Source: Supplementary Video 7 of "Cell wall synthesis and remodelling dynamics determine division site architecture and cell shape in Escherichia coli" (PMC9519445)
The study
The authors use cryo-electron tomography and live fluorescence microscopy to compare wild-type E. coli with mutants altered in making or remodelling the division-site cell wall.

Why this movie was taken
To follow MreB, a cytoskeletal protein of the cell elongation machinery, with and without cell division. Green is MreB-sw-mNeonGreen, filmed by SIM-TIRF (which images close to the coverslip), laid over a single grey bright-field reference image. Left panel, -Ara: no arabinose. Right panel, +Ara: 0.2% L-arabinose induces SulA, an FtsZ antagonist that blocks division. The strain is printed below: wild type (wt) first, ΔenvC (lacks an activator of wall-cutting amidases) last; ftsN-ΔSPOR and ftsL* probably come between (inferred from the frame count and the paper). Cells are on agarose pads at room temperature. Frames are 3 s apart for 3 min per strain, with a printed clock (0 to 180 s) that probably restarts for each strain. Playback 12 fps; scale bar 2 µm.

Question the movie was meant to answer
How do MreB filaments and their movement compare between cells with and without blocked division, and between strains?

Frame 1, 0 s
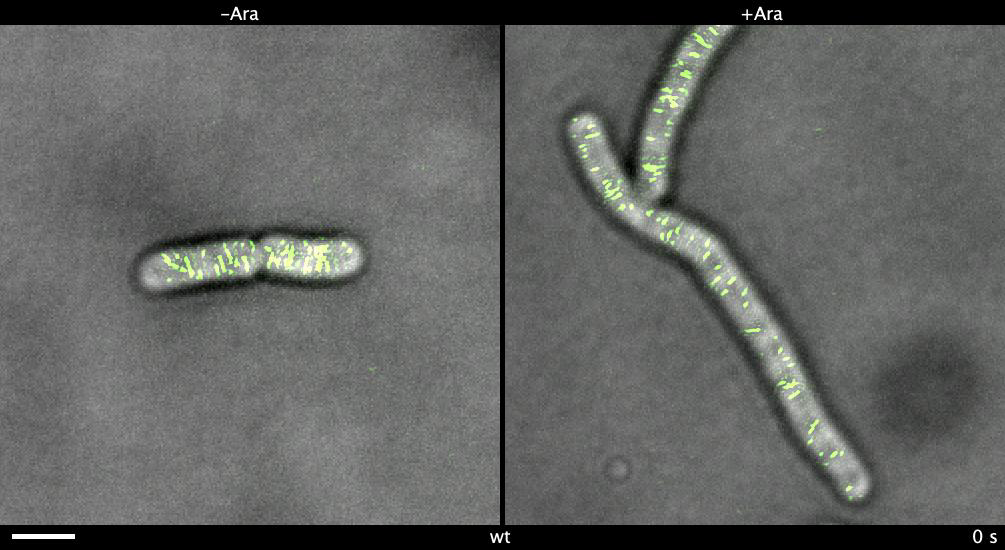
Wild-type E. coli builds its side wall with the elongation machinery (Rod complex), in which MreB, an actin homologue, forms short membrane-bound filaments. In earlier work these filaments align around the cell's circumference and guide the synthases RodA and PBP2, whose wall insertion drives them around the cell. A separate machine, the divisome, is organised by FtsZ at midcell and builds the septum and new poles. Both draw on the same lipid II precursor, so blocking FtsZ with SulA asks whether elongation changes when division stops, and whether division mutants alter that balance.

The uninduced cell is well into division, with a clear constriction between two nearly equal halves. MreB-sw-mNeonGreen marks many short filaments, mostly crosswise to the long axis, in both halves, with few at the constriction and almost none at one pole's tip. The other half looks more crowded, perhaps only because it lies closer to the coverslip.

With SulA induced, the cells have kept elongating without dividing: one is a smooth filament of roughly 15 µm with no visible constriction, and its neighbour runs out of view. Their MreB is also in short, mostly transverse pieces, spread more sparsely along the length. Movement cannot yet be judged.

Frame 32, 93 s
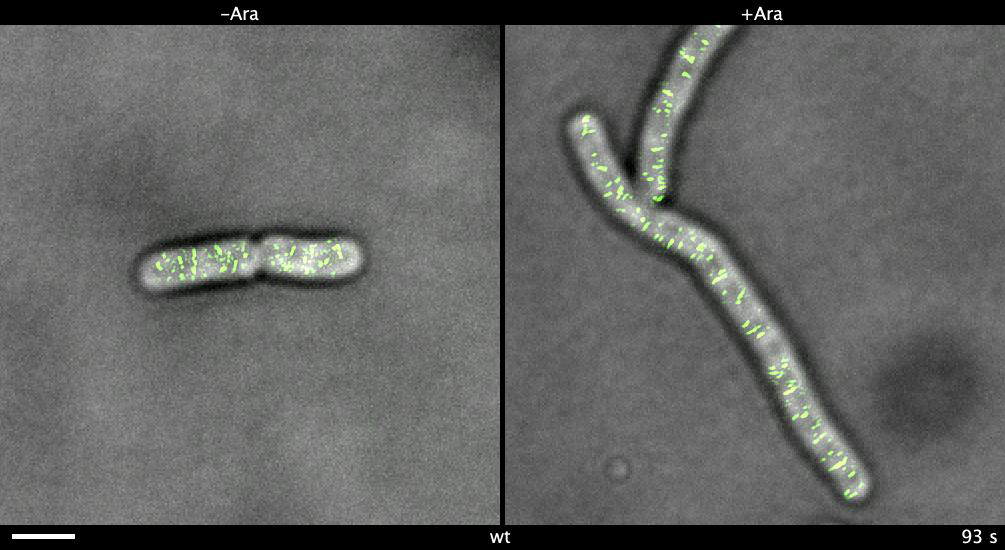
MreB filaments travel across the cell width in both wild-type cells, with and without division, while keeping their crosswise arrangement. In the SulA-blocked cell, short bars near the free pole can be followed from one side of the cell toward the other from about 20 to 45 s. The clearest runs, of more than 250 nm, go at about 14 nm/s in both cells and in both directions, with hardly any run of that length along the axis. This is circumferential travel, close to the roughly 14 nm/s known for *E. coli* MreB (PMC7719821), and in earlier work it is driven by wall synthesis. Many filaments also stay nearly still. Travel, together with assembly and disassembly, makes the pattern lose its resemblance to itself within about 30 s, so few pieces match their original positions by 93 s.

The blocked cell's sparse distal part gains filaments from about 30 s, so the thin spread at 0 s was partly momentary.

In the dividing cell, one bar crosses the width close beside the constriction from about 20 to 54 s, so MreB can run next to a division site. The crowded half has thinned; redistribution or bleaching could explain this. The unchanged constriction is uninformative because the bright-field image is a fixed reference.

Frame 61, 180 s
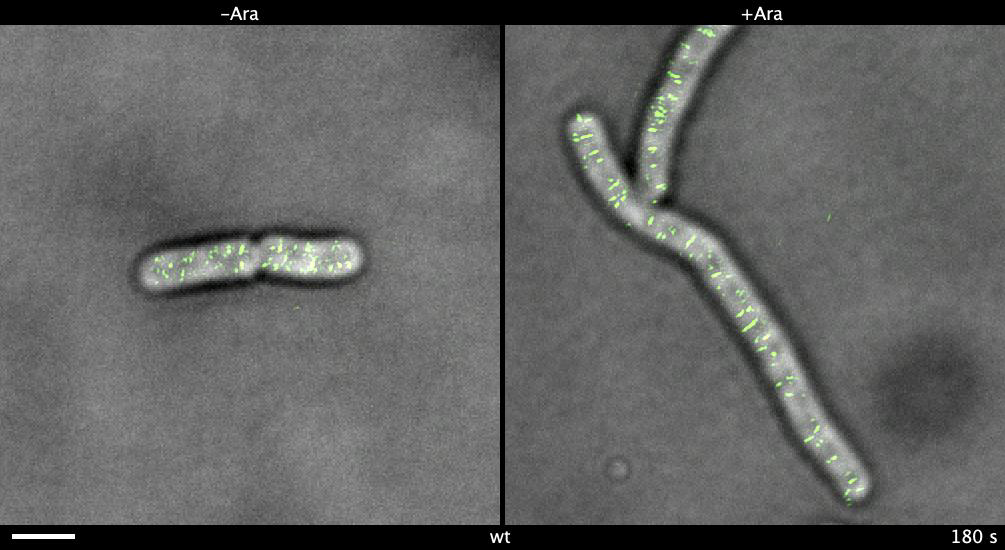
MreB filaments in the SulA-blocked cell keep crossing the cell width to the end of the wild-type sequence, while their distribution along the length keeps shifting. Bars fill the arm beyond the neighbour's pole around 123-138 s, and a denser run persists along the middle to 165 s. The distal part, crowded at 63 s, has lost most of its filaments by 180 s. Elongation machinery thus probably remains active around the circumference without division, although MreB reports the scaffold, not wall insertion itself.

Turnover is not even along the length. The stretch touching the neighbour's pole held filaments at 93 s but is nearly bare from about 108 s, with only a few returning at its edge by 180 s, and the neighbour's own pole empties by 138 s. Fewer filaments may be forming where the cells touch, or the wall may sit slightly further from the coverslip.

The dividing cell also keeps changing its pattern, with no MreB band at the constriction, but its filaments look fewer and shorter by 180 s. Stray specks now appear outside the cells, as expected when reconstructing weaker signal, so bleaching probably explains much of this loss. The clear runs go at about 14 nm/s in both cells, so blocking division brings no visible change in filament speed here, though two fields could hide a modest one.

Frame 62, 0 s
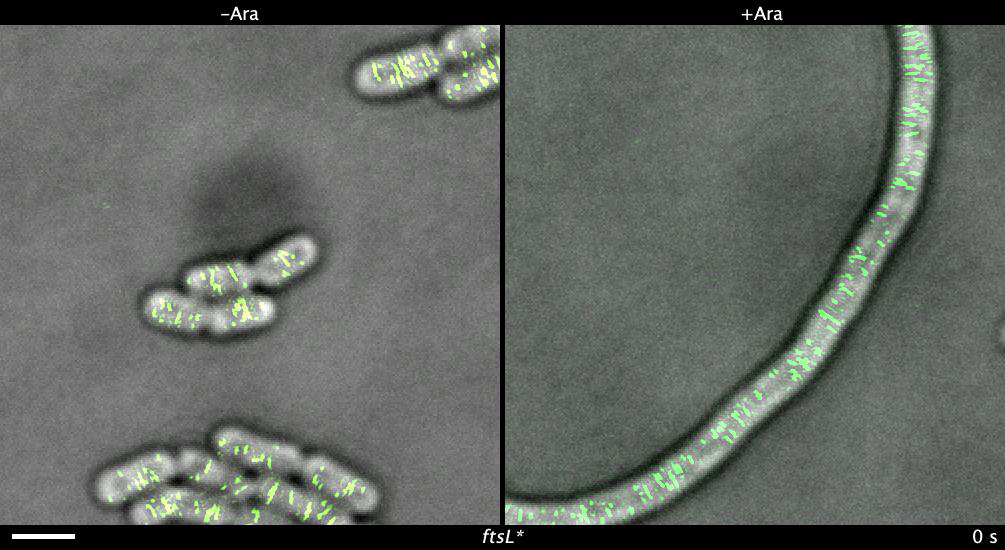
The movie now moves to different cells, the ftsL* strain, with the clock restarted. ftsL* is probably the hyperactive FtsL variant known from other work to switch on the septal synthases FtsWI early, so that cells divide at a shorter length. The uninduced cells fit this: two pairs constrict at only about 4 µm total, against about 7 µm for the wild-type dividing cell, though one wild-type cell is a thin comparison.

With SulA, an ftsL* cell has become a smooth filament of more than 20 µm, with both ends out of view and no visible constriction. Septal synthesis that is easier to activate thus still seems to need FtsZ to build a division site.

MreB forms short, mostly crosswise filaments in both conditions, so early division has not visibly disrupted the elongation scaffold. The filament carries them along its visible length, in dense clusters separated by sparser stretches. Its fuller pattern than wild type at 180 s may just reflect unbleached signal. Movement in this strain cannot be judged yet.

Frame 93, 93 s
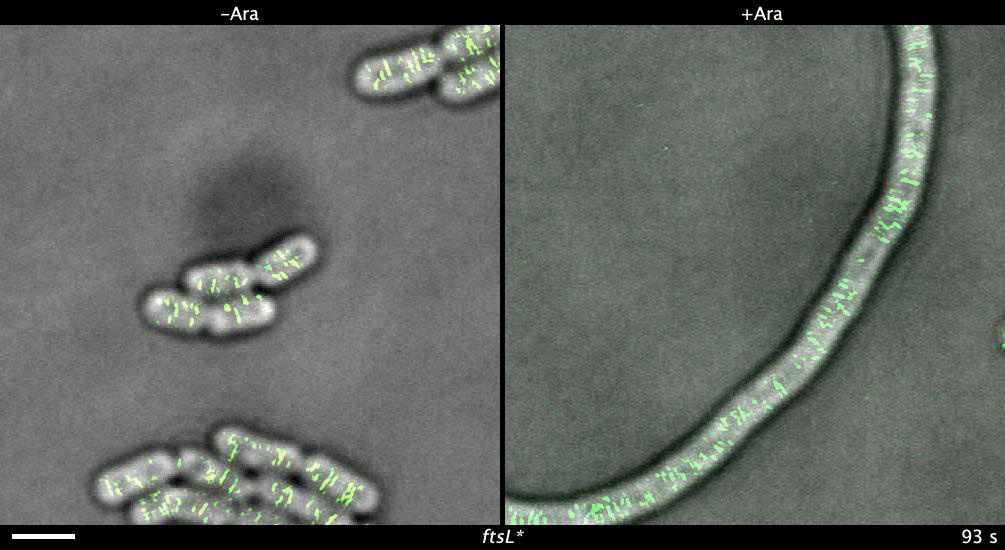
In both ftsL* conditions, MreB filaments travel across the cell width while staying short and mostly crosswise, as in wild type. Clear runs go in both directions, mostly at 10-16 nm/s, with and without division. A filament at that speed crosses the near-coverslip strip, about 0.8 µm wide, in roughly a minute, which sets how fast the visible pattern is replaced.

In the central uninduced group, one half of the lower constricting pair holds a dense cluster through about 30 s, then thins to fewer filaments by 93 s. The outer half of the pair above gains filaments around 63-78 s, and a cell at the edge of the larger group goes from sparse at 15-30 s to a ladder of crosswise bars by 78-93 s. Bleaching cannot produce such gains; filaments must arrive around the circumference or assemble on the spot. No MreB band forms at the constrictions.

The SulA-blocked filament also redistributes MreB: a dense group now occupies its upper bend, with a sparse stretch just below. Scaffold movement thus continues without division in this strain too.

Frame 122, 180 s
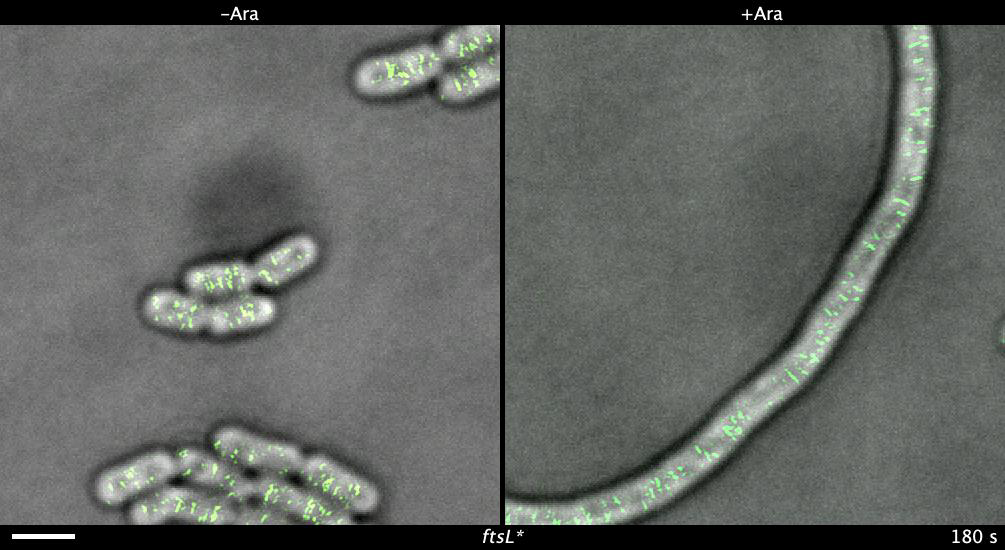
MreB scaffold turnover continues to the end of the ftsL* sequence, with or without division. In the central uninduced group, the outer half of the upper pair fills with filaments by about 108-123 s, then thins to a few by 165-180 s. Its sister half does the opposite, ending with a tight row of crosswise bars. Because the sister half gains filaments while signal falls elsewhere, arrival or new assembly must be adding them locally. The constrictions still gather no MreB band, so elongation filaments remain on the side walls of these short cells.

In the SulA-blocked filament, the dense group at the upper bend disperses, while the stretch below it stays populated and a nearly bare patch opens further along.

By 180 s, many filaments look like short dots in both conditions. Such a shared loss probably reflects bleaching rather than filament shortening. Over the whole sequence, the clear runs across the width average about 12 nm/s in uninduced ftsL* cells and 14 nm/s in the blocked filament, against about 14 nm/s in both wild-type cells. That difference is too small for one field each to carry, so early division leaves the scaffold's arrangement and travel close to wild type here.

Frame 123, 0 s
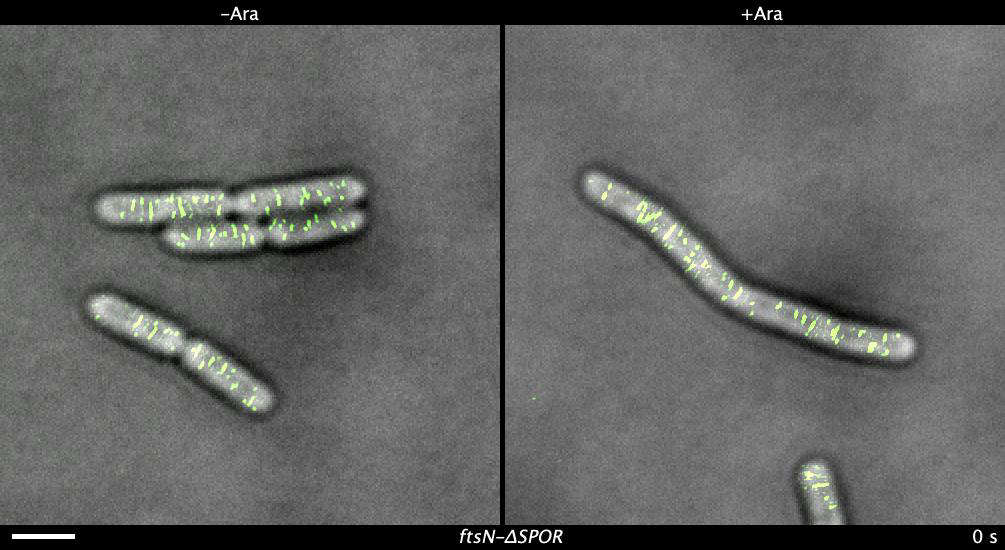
The movie moves to new cells, now *ftsN-ΔSPOR*, which were inferred to come before *ftsL\ but follow it. FtsN activates septal synthesis, and its SPOR domain binds glycan strands stripped of peptides by amidases at the division site. In earlier work, losing SPOR weakens FtsN's recruitment to the septum and slows division without abolishing it. The uninduced cells fit this: all three pairs are clearly constricted at midcell, at about 6.5-8.5 µm total, close to or slightly above the wild-type cell and well above the *ftsL\ pairs. Three pairs cannot show a delay.

With SulA, one cell is a smooth filament of about 12 µm with both poles visible and no constriction.

MreB again forms mostly crosswise filaments along the side walls in both conditions, with few at constrictions and pole tips. The filament carries denser runs separated by a sparse stretch past its bend. Crisp bars return in these unbleached cells, consistent with bleaching behind the dots at 180 s. Movement cannot be judged yet.

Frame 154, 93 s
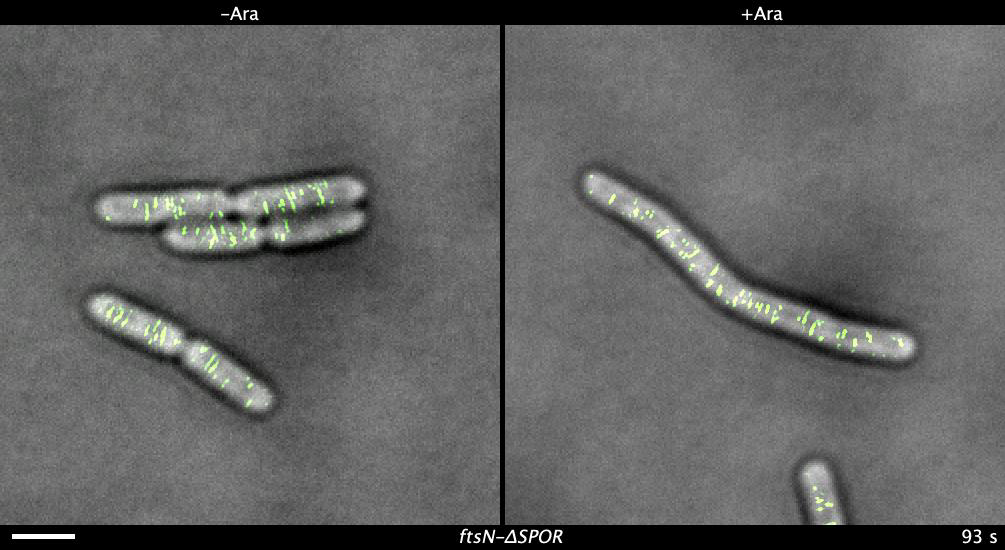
In ftsN-ΔSPOR cells, MreB filaments travel around the side walls while staying short and crosswise, with or without division. Near one pole of the lone uninduced pair, a single bar crosses the width from about 6 to 33 s at roughly 12 nm/s. A second bar comes in from the edge the first moved away from, at about 21 s, and follows it along nearly the same line at the same pace. Elsewhere other bars run the opposite way. Filaments are thus arriving around the circumference, not only assembling in place, and they do so close to a pole.

The nearly empty region at the pair's other pole gains filaments by 15-30 s and stays populated to 93 s. In the lower of the two touching pairs, the outer half empties to a small group beside the constriction by about 84-93 s. No MreB band forms at the constrictions, so these cells show no sign that the elongation scaffold gathers there when FtsN lacks its SPOR domain.

In the SulA-blocked filament, the sparse stretch past the bend now carries a close row of crosswise bars, while the dense run nearer the opposite pole has thinned. That gap was temporary, and here too a few bars make clear crosswise runs without division.

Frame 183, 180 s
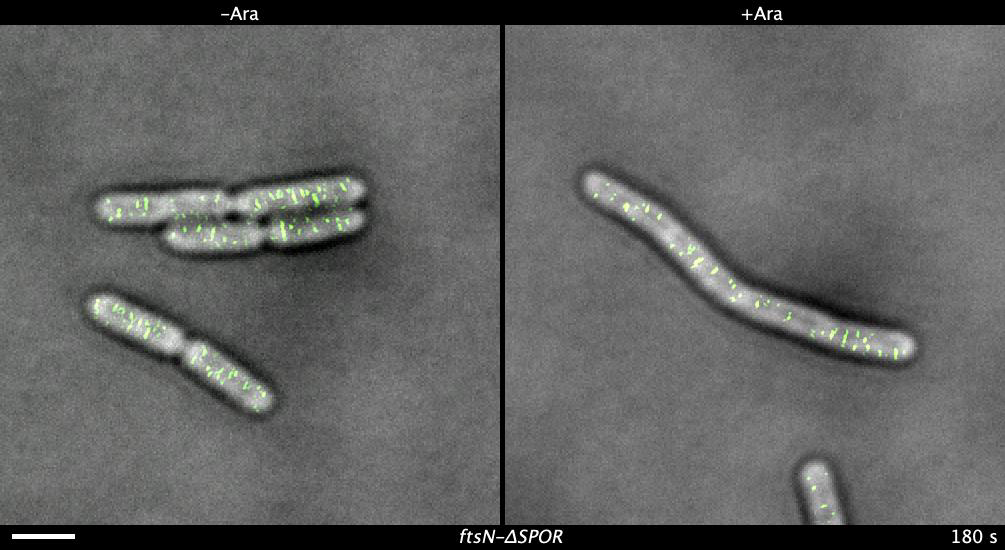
MreB scaffold turnover continues to the end of the ftsN-ΔSPOR sequence, with and without division. In the lower touching pair, the outer half that was almost empty at 93 s regains filaments from about 100-110 s. Small pieces appear at its side edge and move in toward the midline, as expected for filaments arriving around the circumference. Bars gather beside its constriction from about 138 s, and filaments lie along the whole half by 180 s, while its sister half thins. In the pair above, the half beside one pole empties at 108-123 s and then refills, and a gap opens closer to midcell. These opposite changes within one pair again mean local arrival or assembly on top of bleaching. The constrictions still gather no MreB band.

In the SulA-blocked filament, the close row past the bend breaks up by about 123 s, as a denser run forms toward the nearer pole; crosswise bars are still there at 180 s. Many filaments elsewhere are now short dots, as in the earlier strains, so bleaching remains the likeliest cause. Clear runs across the width average about 13 nm/s in both conditions, close to wild type, though the blocked filament gives only five. ftsN-ΔSPOR thus shows no obvious difference in MreB arrangement or travel.

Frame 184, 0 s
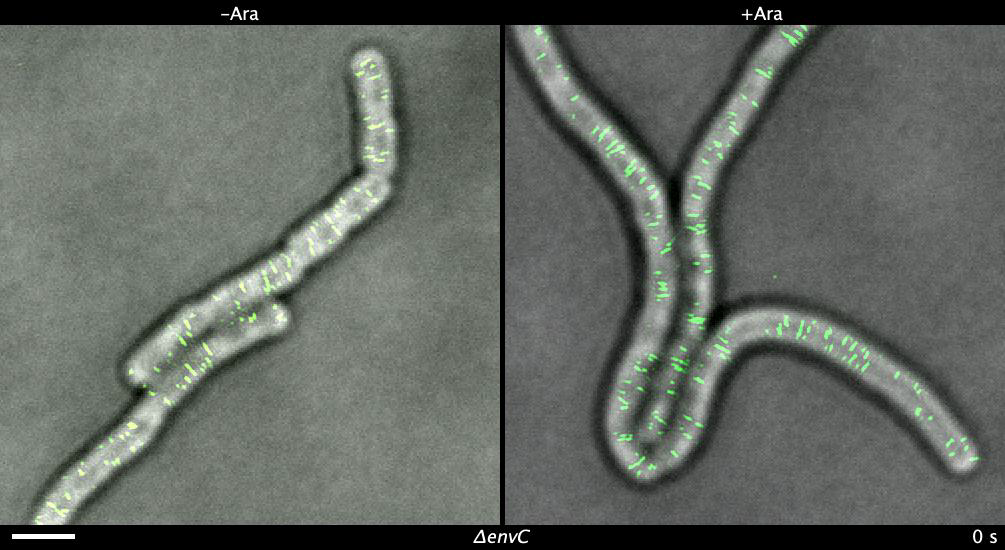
The movie moves to its last strain, ΔenvC. EnvC activates the amidases AmiA and AmiB, which split septal peptidoglycan between daughters; in earlier work its loss leaves cells in chains. The uninduced cells fit this: one chain of about 14 µm has units of roughly 4-6 µm that stay joined, and a second lies alongside it. Some junctions are only shallow notches, unlike the deep waists in ftsN-ΔSPOR, as expected if the septum is poorly split. Bright field cannot show whether a septal wall already closes them.

With SulA, the cells are smooth filaments without visible notches. One folds into a hairpin and exceeds 30 µm in view. This supports the chain notches being FtsZ-dependent division sites.

MreB again forms short, mostly crosswise filaments along the side walls in both conditions, through the hairpin and without a band at the notches. Chaining has therefore not visibly disrupted the scaffold; its movement cannot be judged yet.

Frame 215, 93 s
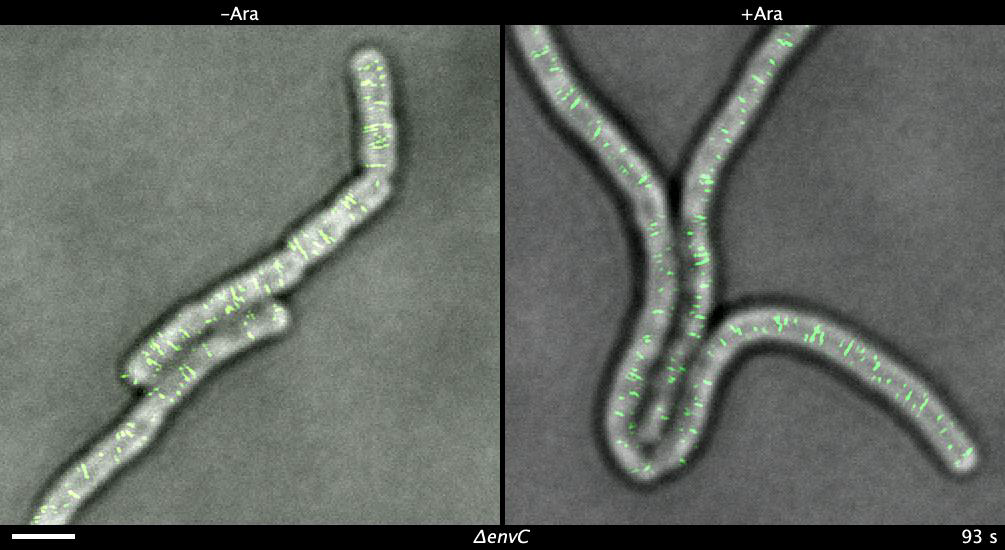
MreB filaments in ΔenvC keep turning over along the side walls while staying short and mostly crosswise, but they travel much more in the SulA-blocked filaments than in the chains. In the blocked filaments, many bars cross the width in both directions at about 13 nm/s. In the uninduced chains, few make a clear crossing and many hold their place; a bar just before the bend junction, for instance, stays there from about 75 s. Failed separation might slow the scaffold, but this is one field, and poorer contrast or its position on the coverslip could contribute.

The chain's nearly bare stretch beside one end's pole still gains a row of crosswise bars by 93 s, and the opposite terminal unit holds a tight set near its junction. The neighbouring chain's dense group beside that first pole meanwhile thins. No lasting band forms at the notches, so units that fail to separate keep the elongation scaffold spread along their sides.

In the hairpin filament, the free arm's dense run thins by about 45-63 s, then refills with crosswise bars at 78 s, and its sparse outer part is populated by 93 s. Loss followed by regain cannot be bleaching. The pole tucked inside the hairpin, belonging to the neighbouring filament, loses most of its bars.

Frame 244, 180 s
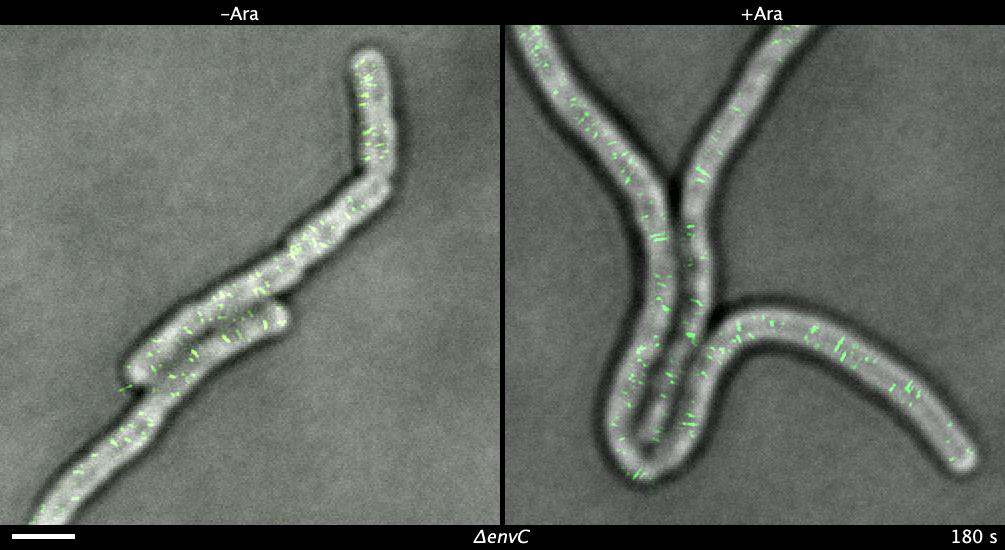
MreB scaffold turnover continues to the end of the ΔenvC sequence, in chains and in SulA-blocked filaments. In the chain, the row of crosswise bars beside one pole thins, while the neighbouring chain's polar unit, sparse behind its tip at 93 s, carries several bars by 180 s. The tight set in the opposite terminal unit loosens into fewer, shorter pieces, and the notches still hold no lasting MreB band.

In the hairpin filament, the limb alongside its neighbour fills with crosswise bars by about 123-150 s, as the neighbour's dense run there thins. The free arm's tip empties by 180 s, leaving a small group further back. These local gains mean arrival or assembly on top of bleaching, which probably explains the general loss and the dot-like pieces.

Across all four strains, MreB stays mostly transverse, and in the cells that make clear runs it crosses the width at about 11-14 nm/s with or without division, so elongation probably continues independently of FtsZ. The ΔenvC chains are the exception in amount rather than speed: about one filament in ten moves more than 200 nm, against roughly a quarter to two fifths in the other cells. Because single fields represent each case, only more cells could show whether chaining itself lowers MreB travel.

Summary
*E. coli* lengthens by inserting wall along its sides, guided by short MreB filaments at the membrane, while FtsZ organises a separate division machine at midcell. In each strain, uninduced cells carry division sites: constrictions in wild type, short pairs in *ftsL\, deep waists in *ftsN-ΔSPOR*, and chains with shallow notches in ΔenvC. SulA-induced cells are smooth filaments at 0 s, so they had evidently grown without dividing before filming.

In both conditions MreB forms short, mostly crosswise bars along the side walls. Some travel across the cell width, in both directions, at about 11-14 nm/s; others stay nearly still. The pattern loses its resemblance to itself within about 30 s, and groups thin in one place while others appear elsewhere. In *ftsN-ΔSPOR*, one daughter half emptied by 93 s and refilled from about 100-110 s, with pieces entering at its side edge. This is circumferential travel, driven by wall synthesis according to other work, on top of assembly and disassembly. General dimming and dot-like pieces by 180 s probably reflect bleaching.

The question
The movie answers it in part. MreB filaments are short, mostly transverse and moving with and without division in all four strains. The clearest runs go at about 14 nm/s in wild type with and without SulA, 12 and 14 nm/s in *ftsL\, 13 nm/s in both *ftsN-ΔSPOR* conditions, and 11 and 13 nm/s in ΔenvC (uninduced and SulA-induced in each pair). Blocking FtsZ therefore neither stops MreB nor visibly speeds it up, as relief from competition for lipid II might have done.

The share of travelling filaments differs more. In the ΔenvC chains only about one in ten moves more than 200 nm, against about three in ten in the SulA-blocked ΔenvC filaments and a quarter to two fifths elsewhere. The run speeds come only from filaments that make long runs, one field represents each case, and bleaching and distance from the coverslip affect what is visible. Many more cells would be needed to show a real effect of strain or division, and MreB does not itself report wall insertion.

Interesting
Two filaments near one *ftsN-ΔSPOR* pole cross the width one behind the other, along nearly the same line, in the same direction and at the same pace (6-45 s). One may follow the wall track left by the other, or both may be parts of one longer structure. The sequence is certain, its cause is not. Imaging the whole circumference with a label for new wall would test this.

MreB forms no lasting band at constrictions, but it is not kept away from them: in wild type a bar crosses the width close beside the constriction (about 20-54 s). The deepest waists hold least MreB. Membrane curvature or divisome proteins might limit it there, although constricted wall also lies further from the coverslip, so exclusion is unproven. Imaging cells upright in microholes would help; in earlier work MreB comes to the division site through FtsZ (PMC6946637), perhaps at earlier stages than most seen here.

SulA-blocked filaments show no leftover notches, even in ΔenvC. Constrictions begun before induction may have finished or been smoothed out by side-wall growth. This is speculative, since induction was not filmed. Following notched cells from arabinose addition, with and without the MreB inhibitor A22, would distinguish these.

